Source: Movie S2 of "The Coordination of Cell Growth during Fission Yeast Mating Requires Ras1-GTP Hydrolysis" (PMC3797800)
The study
The authors work with the fission yeast Schizosaccharomyces pombe. The small GTPase Ras1 acts in the response to mating pheromone, both through a MAPK cascade and through Cdc42, which controls polarized growth. Gap1 is the predicted GTPase-activating protein (negative regulator) of Ras1. The authors compare wild type cells with cells lacking Gap1 or carrying Ras1 mutations.

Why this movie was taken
It is the gap1 deletion member of a set of time-lapse movies comparing the strains in pheromone; Movie S1 is wild type. Cells sit on minimal media with agarose (2% agarose plugs in the methods) at 29°C with 10 μM pheromone. Strains in this study also lack cyr1, so they respond to pheromone without starvation and divide at a smaller size, and carry the sxa2>lacZ reporter, which is not visible here. Bright field, single panel, no fluorescent marker. One image every 15 min; 63 frames would span about 15.5 h. No clock or scale bar is printed, and the delay between adding pheromone and the first frame is not stated.

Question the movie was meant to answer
How do the shape, growth and condition of cells lacking Gap1 change over time in pheromone?

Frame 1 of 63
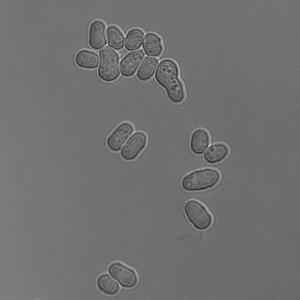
These fission yeast are walled rods that normally grow by adding wall at their tips, where Cdc42 directs secretion and actin, and divide by a septum across the middle. Mating pheromone, sensed by a G-protein-coupled receptor, activates Ras1, which works through two arms: the MAPK cascade, which drives mating gene expression and G1 arrest, and Cdc42, which in wild type cells focuses growth into a projection, the shmoo, toward a partner. Gap1 is predicted to speed GTP hydrolysis on Ras1. Without it, Ras1 should stay active longer or over more of the cortex, so the movie tests whether cells can still confine growth to one site and stay healthy. Loss of cyr1 lowers cAMP signalling, letting them respond without starvation.

At this point most of the 17 or so cells are short, stubby ovals or rods with smooth outlines and fairly even cytoplasm, as expected of small-dividing cyr1 cells, and none has a clear shmoo. Several lie as touching pairs, probably recent sisters. One cell at the edge of the cluster is already different: it is long, with a broad body, a waist and a narrower lobe, and dark granules or vacuoles inside. It could be an early pheromone response, a misshapen division or a stressed cell; one frame cannot decide.

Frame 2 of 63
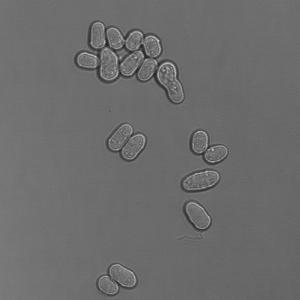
The cells did not visibly change shape in these 15 minutes: all 17 keep their outlines, none has divided, and none has started a clear projection. That fits the biology. Receptor signalling and Ras1 loading can happen within minutes, but the transcriptional response and the building of new wall at a Cdc42 site take longer, and ordinary tip growth over one interval would be barely measurable here. Active Ras1 may already be accumulating without Gap1, but bright field cannot show it.

The waisted cell keeps its broad body and narrower lobe, with no septum evident at the waist, so it is not simply about to separate. Its inclusions, dark before, now look bright because the focus shifted and reversed the contrast in every cell; they are probably refractile vacuoles or granules, and their change in tone is not a change in the cell's condition. The smooth, intact outlines of its neighbours give a baseline for judging later growth or lysis.

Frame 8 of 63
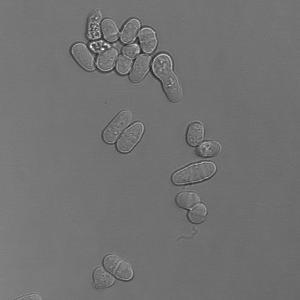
Over these 90 minutes the population kept growing and dividing, so pheromone has not yet imposed a complete G1 arrest; cells already past commitment probably finish their cycle. Three cells septated and split into daughters, while one in the lowest group and the end cell of the cluster's top row now carry septa. Others lengthened, including the side-by-side pair, and the small cell of the lowest group has begun to taper at one end, an early sign of polarized growth. The waisted cell still has no septum, and its narrow lobe has extended at the tip, which favours a polarized projection over a misshapen division.

The first deaths also came, and abruptly: within one 15-minute interval, the rod at the cluster's edge and the adjoining new daughter of the large cell collapsed into shrunken, coarsely granular remains. That speed fits wall failure releasing turgor. Their contact and shared timing could mean local wall digestion at an attempted fusion, since in other work a fusion focus that is too diffuse lyses mating pairs, and one made in dividing cells can lyse them after division (PMC9671092). Stress during daughter separation is an alternative for the daughter, and no breach is visible.

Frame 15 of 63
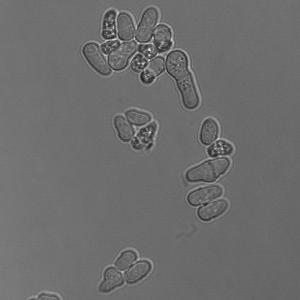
Lysis is now spreading, mostly through cells that have just divided. Seven more cells or daughters collapsed into granular remains, each within about one or two intervals, as expected when a wall breaks and turgor is lost. Two septated cells in the cluster each lost one daughter while the sister stayed smooth, so their septa had probably sealed. The small sister pair died about an hour apart. In the side-by-side pair, both cells septated; one gave two intact daughters, whereas both halves of the other lysed.

This weakens my fusion-only reading: glucanases digesting the septum may expose a weak wall. Yet nearly all victims touch neighbours, so misplaced, Ras1-driven fusion digestion remains possible, and one that died last had no septum.

Survivors still grow and divide, so G1 arrest remains incomplete. The large lone cell has septated and bulges at its division site, a lowest-group cell has pushed out a blunt projection, and the waisted cell's lobe is longer, showing that polarized growth continues without Gap1.

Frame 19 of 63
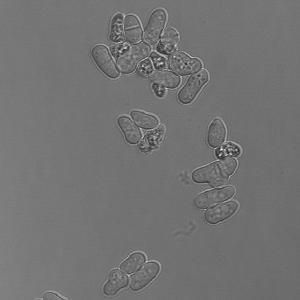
Lysis paused this hour: no new cell collapsed, and the survivors kept growing and dividing, so pheromone still has not arrested them uniformly. The waisted cell built a septum at its narrow region within about 15 minutes. By the third interval its daughters had hinged apart, and they then swung further, both intact. This is probably turgor rounding the new ends as glucanases dissolve the primary septum, one side giving way first. Separation therefore does not always kill cells without Gap1. I had favoured a mating projection over a misshapen division; instead the lobe became most of a daughter, while the broad body kept a short stub of it.

Two more cells have laid down septa: one at the top of the cluster and, more faintly, the leftmost cell of the cluster. The small cluster survivor lengthened after its sister's death, supporting a sealed septum. The lone septated cell bulges further on one side of its septum, suggesting misplaced growth or wall yielding there; unfocused Cdc42 is a plausible cause, but unseen.

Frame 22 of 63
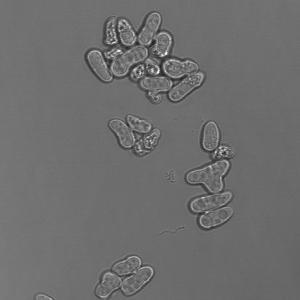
Lysis has resumed after the pause, while surviving cells keep adding wall at one or a few sites. Between the last two frames, the smooth upper cell of the central group shrank to an irregular, granular outline, probably after losing turgor. The septated cell at the top of the cluster became narrower and coarsely granular, especially in its upper half; the lower half's fate is unclear. Focus reversal brightened every cell, so I rely on outline as well as granularity. The septated cell fits a vulnerable division site, but the central victim had already divided and touched a neighbour, so septum digestion cannot explain every death.

The lone cell's bulge steadily became a third lobe, too sustained for passive yielding alone. Growth probably restarted beside the septum before the daughters separated, consistent with misplaced Cdc42 activity. The broad daughter's stub and a blunt end in the lowest group have also become more distinct, as expected of shmoo-like growth, although bright field cannot show whether Ras1 drives it.

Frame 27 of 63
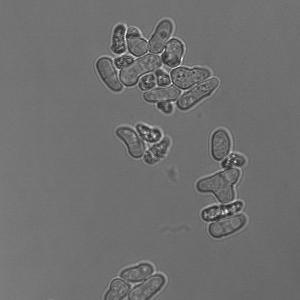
Division seems to be giving way to polarized growth while wall failure continues: no survivor visibly divided in these 75 minutes, so pheromone arrest may finally be taking hold. The upper of the two rods below the three-lobed cell collapsed within one interval, becoming narrow and granular without a visible septum first. That again argues against septum digestion as the only cause. The rod touched living neighbours, so misplaced fusion digestion remains possible, as does a general wall defect. The central victim is now plainly granular debris.

The uncertain lower half at the top of the cluster survived: it stayed smooth and rounded out against its shrunken sister, as expected when a sealed septum holds turgor after the opposing pressure is lost.

Survivors are still remodelling. The central group's remaining cell has become curved with a tapered end, while the broad daughter's stub has thickened and lost its sharp neck. Growth there seems to have spread rather than stayed focused, plausibly through poorly confined Ras1–Cdc42 activity. The three lobes remain joined.

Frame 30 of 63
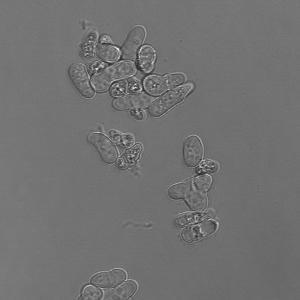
Polarized growth continues in the survivors while death takes a different form. The broad daughter's stub still narrows at its neck, but I can resolve no septum across it, so it looks like a growing tip. Its narrow sister, the tapered rod beside it, is drawing out the end that their division created, so growth can start and stay at a new end without Gap1. No new septum formed, so a partial arrest remains possible. In the three-lobed cell, the old septum still crosses the base of the upper lobe and a cleft now shows at one edge of it. That lobe is therefore one daughter, and the other two lobes belong to its sister; separation is late.

The lower rod under the three-lobed cell first showed two large rounded internal areas, probably vacuoles. Within two intervals its remaining contents clumped between them while its outline held. This suggests vacuole swelling or membrane failure inside a largely intact wall, not simple bursting. The leftmost cell also turned from smooth to finely granular in the last frame, on both sides of its septum. The ragged oval in the upper cluster is probably healthy: it is the survivor of an early one-sided lysis, and its dead sister's granular remains lie against it.

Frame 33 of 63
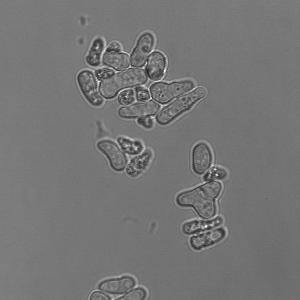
Polarized growth continues in some cells while others decline inside an intact wall. The tapered rod beside the broad daughter has lengthened, keeping a narrow tip, so growth can still be held at one end without Gap1, as in a shmoo, though no fusion is visible. The broad daughter's stub runs smoothly into its body, as expected of continuing tip growth. In the three-lobed cell the septum still crosses the base of the upper lobe, but the daughters have made no progress toward separation.

The leftmost cell became steadily coarser over the last three intervals, first finely granular and then patchy, with a shallow indentation near its septum. It keeps its full length, so its cytoplasm or vacuoles seem to be changing before any loss of turgor. Because it had septated hours ago without separating, I cannot exclude the division site as the weak point. The lower rod below the three-lobed cell, whose contents had already clumped, has narrowed, as expected when a failing membrane no longer holds turgor, yet its two rounded areas remain. The top rod again shows the rounded internal body it has had for over an hour, probably a vacuole.

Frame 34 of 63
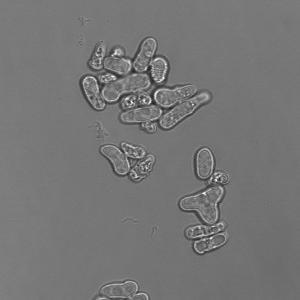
The surviving cells did not measurably change in these 15 minutes: none died, divided or fused. Focus reversed contrast in every cell, which narrows outlines and sharpens internal edges, so apparent roughening is not evidence of lost turgor. The ragged oval shows this best. It looks slightly smaller and ridged now, as it did after each earlier focus reversal of this kind, and in between it looked full again. The ridges are probably its dead sister's remains lying against it, while its own outline stays rounded.

The broad daughter's body stays smooth and its stub granular, but no boundary can be resolved between them, so they still look like one compartment. The tapered rod keeps its narrow tip without measurable lengthening. The leftmost cell stays patchy but holds its length and a mostly smooth outline, consistent with internal change while the wall is still stretched. Loss of Gap1 therefore does not make all cells fail together.

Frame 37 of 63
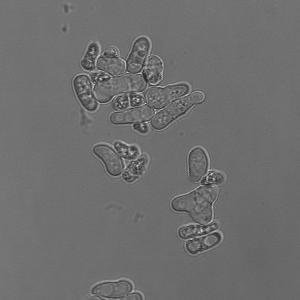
The living cells are still adding or yielding wall locally while their vacuoles seem to enlarge, and none newly collapsed in these 45 minutes. The tapered rod barely lengthened, yet its narrow tip became a rounded knob, so new wall may be spreading around the tip instead of driving it forward. Weakening wall swelling under turgor is the alternative, and the tip touches no partner, so fusion is not the cause. In the three-lobed cell the septum at the base of the upper lobe was still visible one interval ago, and a rounded body fills part of that lobe. The faint internal edges elsewhere are probably more such bodies rather than further septa.

The leftmost cell and the top rod have coarser, patchier contents inside full-length, smooth outlines, and the top rod now holds several rounded bodies. That suggests vacuole enlargement or cytoplasmic stress before any wall failure. The ragged oval has not shrunk; the blotches along one side still match its dead sister's remains. The broad daughter's stub also stayed full-sized and smooth-edged.

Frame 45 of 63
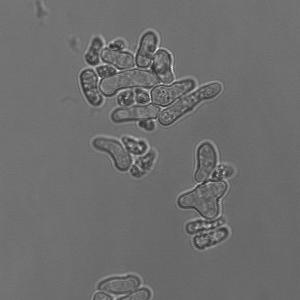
The surviving cells now put most of their growth into elongation and projections. Over these two hours none visibly divided or abruptly burst, so they may be arrested or cycling slowly. The tapered rod's knob became the front of a longer finger, so I was wrong to favour sideways spread there. Its growth zone resumed advancing, presumably with Cdc42 and secretion held near the tip. The central group's curved cell also lengthened at its tapered end, and the oval above the three-lobed cell narrowed where it faces that cell.

The ragged oval pushed a narrow lobe out past its dead sister's remains and between its neighbours. It is growing at or beside the end made by its old division, so a sister's lysis does not stop the survivor from polarizing. Cells without Gap1 can therefore still build projections, though no fusion is visible.

The three-lobed cell still shows a curved boundary under its upper lobe at the sharpest focus, so that lobe probably remains a separate daughter; rounded bodies, probably vacuoles, fill much of the rest. Below it, the lower rod's two large rounded areas persist inside a shrunken wall, as expected of a cell that died with swollen vacuoles.

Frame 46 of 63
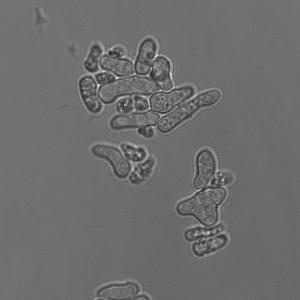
The surviving cells did not measurably change in these 15 minutes: none divided, fused or collapsed, and the whole field drifted together, so no cell moved by itself. The tapered rod's finger and the central curved cell's narrow end kept their length, which fits slow wall addition at the tips, where one interval of growth is too small to resolve. Their arrest or cycling state remains open.

The ragged oval still holds its narrow lobe between its neighbours, full and smooth-edged, as expected of a living daughter that keeps turgor beside a dead sister. The three-lobed cell keeps its outline, but focus is too soft here to show the boundary under its upper lobe. The lower rod beneath it keeps its two rounded areas inside a shrunken wall and the leftmost cell stays patchy without shrinking, so a dead or declining cell can hold its shape for hours without wall rupture, unlike the early abrupt lysis.

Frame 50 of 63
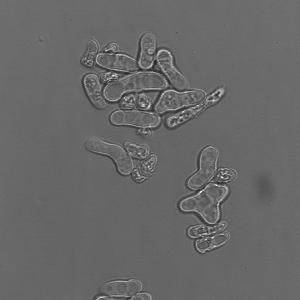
Polarized growth and sudden death now occur in the same cells. The tapered rod, which had built the longest finger, was full and smooth one interval into this hour. By the next it was narrower and coarsely granular, then it shrank further and pinched at the finger's base. This fast loss of turgor, with no septum seen, suggests wall failure. The growing stub of its sister, the broad daughter, abuts the pinch, so misplaced fusion digestion is possible, but the broad daughter stayed intact and a general wall defect would also fit. The pinch itself came after the collapse, perhaps as the stub pressed on a slack wall.

The ragged oval's lobe lengthened into a finger that now carries it well past its dead sister. The central curved cell extended its narrow end. The oval above the three-lobed cell bent and grew sideways past it, without visible fusion. Large rounded bodies, probably vacuoles, are now plain in several living cells, including the three-lobed one. The dead lower rod still shows its two rounded areas, so such bodies can outlast the cell that made them.

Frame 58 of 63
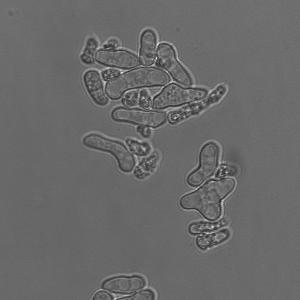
The surviving cells spent these two hours on localized growth, and none visibly burst, divided or fused. In the three-lobed cell only the upper lobe lengthened, past the neighbouring granular remains, while the other two barely changed. A boundary still crosses its base, so this is probably one daughter growing at its free end while its two-lobed sister has stalled, rather than one cell choosing among three sites. The rod at the lower edge of the upper cluster also extended, by roughly a tenth, mainly toward the dead tapered rod; a corpse cannot fuse, so contact may be incidental.

The broad daughter raised an angular shoulder into the junction between its neighbours, while its stub became more pointed. That could be a second growth site or a body moulded by crowding. Its granules persist, but its full outline indicates that it still holds turgor, as do the leftmost cell and top rod. Granularity alone is thus a poor predictor of imminent lysis. Large rounded bodies, probably swollen vacuoles, persist in the three-lobed cell and in the large curved cell above the broad daughter.

The dead rod's pinch has largely evened into a beaded residue, weakening my suggestion that the daughter's stub was pressing it in.

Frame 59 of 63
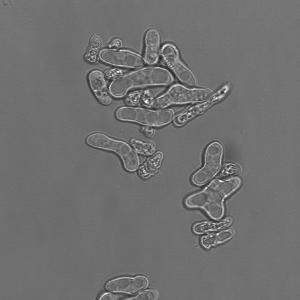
The broad daughter has probably lost turgor during this interval. Its body narrowed by roughly a quarter, its flanks sank inward and a gap opened toward the dead tapered rod, while its length hardly changed. Focus reversed contrast in every cell, but the rod below it and the large curved cell above kept nearly their full width, so the narrowing is probably real. An elastic wall held taut by turgor would slacken this way if the membrane or wall failed. No septum or breach is visible. The stub lies against a dead rod, so fusion there with a living partner is unlikely; digestion at another contact or a general wall defect remains possible.

This cell was granular long before it narrowed, so I dismissed granularity too firmly: it may mark slow decline, though not its timing. The leftmost cell looks patchier and slightly indented, but is not clearly collapsed. The other survivors show no measurable growth, division or fusion.

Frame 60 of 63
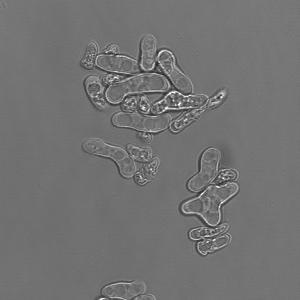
The broad daughter has now clearly died, confirming the turgor loss I had called probable. Its body narrowed further, its flanks became angular, and its fairly even cytoplasm broke up into coarse, refractile clumps. Shrinkage was noticeable one interval before this clumping, so the cell probably leaked water and solutes first. Its organelles and cytoplasm then condensed as the membrane stopped maintaining the interior, while the wall kept a shrunken cast of the cell. Clumping runs from the body into the stub, which fits one continuous compartment without a sealed septum. The large curved cell above and the rod below stayed full and smooth, so neither shows a joint lysis with it; a general wall defect or one-sided digestion both remain possible.

The leftmost cell is also declining: its lower half is more granular and ragged, while a rounded body, probably a vacuole, persists in its upper half. The three-lobed cell and most other survivors show no measurable growth, division or fusion.

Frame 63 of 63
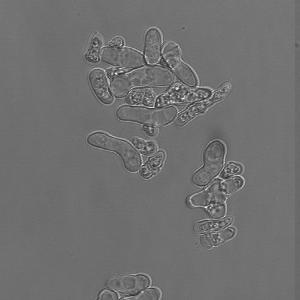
The three-lobed cell is failing after hours of growth, in much the way the lower rod died. Refractile material appeared between its left and lower lobes within one interval. By the next, the contents of its middle and lower lobe had clumped, and a coarse, broken boundary marked the base of the upper lobe. Its outer shape changed little, unlike an abrupt collapse. A smooth rounded area, probably a swollen vacuole, still fills the left lobe, so cytoplasm seems to be condensing around large vacuoles as the membrane fails. The upper lobe, the other daughter behind the old septum, keeps its outline and may still be alive. Weakening of the septum during late separation could have started this, but no breach is visible.

The leftmost cell again shows a full, smooth outline, so the raggedness I read as decline was probably partly defocus, though its contents remain granular. The broad daughter stays a clumped corpse. Most survivors keep their outlines, with no fusion visible.

Across the movie, cells lacking Gap1 divided, polarized and sometimes grew at several sites, yet many died, some without visible septa. Prolonged Ras1 signalling could link misplaced growth to wall failure, but this movie has no marker to show it.

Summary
Fission yeast grow by Cdc42-directed wall addition and divide by septation. Pheromone, through Ras1, should arrest the cycle and focus growth into a shmoo; without Gap1, Ras1 presumably stays active too long and over too much of the cortex (PMC6070293). Cells started short, smooth and mostly unprojected (0 h). By 1.75 h several had divided, so arrest was incomplete, and the first two had collapsed. By 3.5 h seven more had lysed, mostly after septation, within one or two intervals each. A large septated cell bulged beside its septum (by 3.5 h) and became three-lobed (by 5.25 h) without separating. Deaths from about 5 to 7.5 h included unseptated cells and one that clumped around two large vacuole-like bodies. From about 8 to 11.5 h, survivors mainly elongated, bent or made fingers, and some filled with rounded bodies, probably swollen vacuoles. The cell with the longest finger collapsed at about 11.75 h, its broad sister shrank and clumped at 14.5–14.75 h, and the larger part of the three-lobed cell clumped by 15.5 h. I saw no fusion.

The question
Cells lacking Gap1 changed from stubby ovals into enlarged, elongated, curved, fingered or multi-lobed cells, while many lost turgor and died. Growth was not simply abolished: some cells held one tip for hours, whereas others widened or grew at several sites. Death came in waves, and several cells stayed intact to the end. The movie answers this clearly for shape and loss of integrity (frames 8, 15, 19, 34, 50, 60 and 63), but only partly for growth and cell cycle, because septa were often faint. In Movie S1, a few wild type cells lengthened into slim rods for nearly 10 h, the two sisters in full view each mainly from one end, and none visibly lysed, so the deaths and extra lobes are not the usual response. Cells with Ras1 locked active (G17V, Movie S3) also became misshapen and lysed, which fits excess Ras1 activity as the cause. This movie alone cannot show it, and the wild type sample is small.

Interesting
1. One daughter often lysed while its sister survived (frames 9–27), and one survivor later grew a finger past its dead sister (frames 40–50). The septum had probably sealed. In other work, a fusion focus made in dividing cells sometimes sits at the division site, and some of those cells lyse after division (PMC9671092), so a mating focus misplaced at the septum could be the cause. I am sure of the asymmetry, less of the cause. Imaging Fus1 or Myo52 in pheromone, with sorbitol support and a membrane-impermeant dye, would test it.

2. The large cell restarted growth beside its septum without separating (frames 15–22). It was probably two joined daughters: one with two lobes, and one that alone lengthened later (50–58). Cdc42 may persist at the division site. In Movie S6, where CRIB-GFP reports active Cdc42 in cells lacking Gap1, the signal marks septa and stays at the division-made end of one survivor. The shape is certain, the mechanism a guess. CRIB-GFP with a septum marker, with and without Gap1, would test it.

3. Lysis took unseptated cells too, including the finger-bearing one (frame 48), usually beside neighbours, yet without visible fusion. The first two deaths were touching cells within one interval (frames 6–7), and in Movie S6 half of a septated cell and its close neighbour also vanished together. Misdirected fusion digestion and general wall weakness both fit; confidence in either is low, since most cells are clustered. Comparing isolated with touching cells, deleting the fusion formin Fus1, and imaging secreted glucanases would separate them.

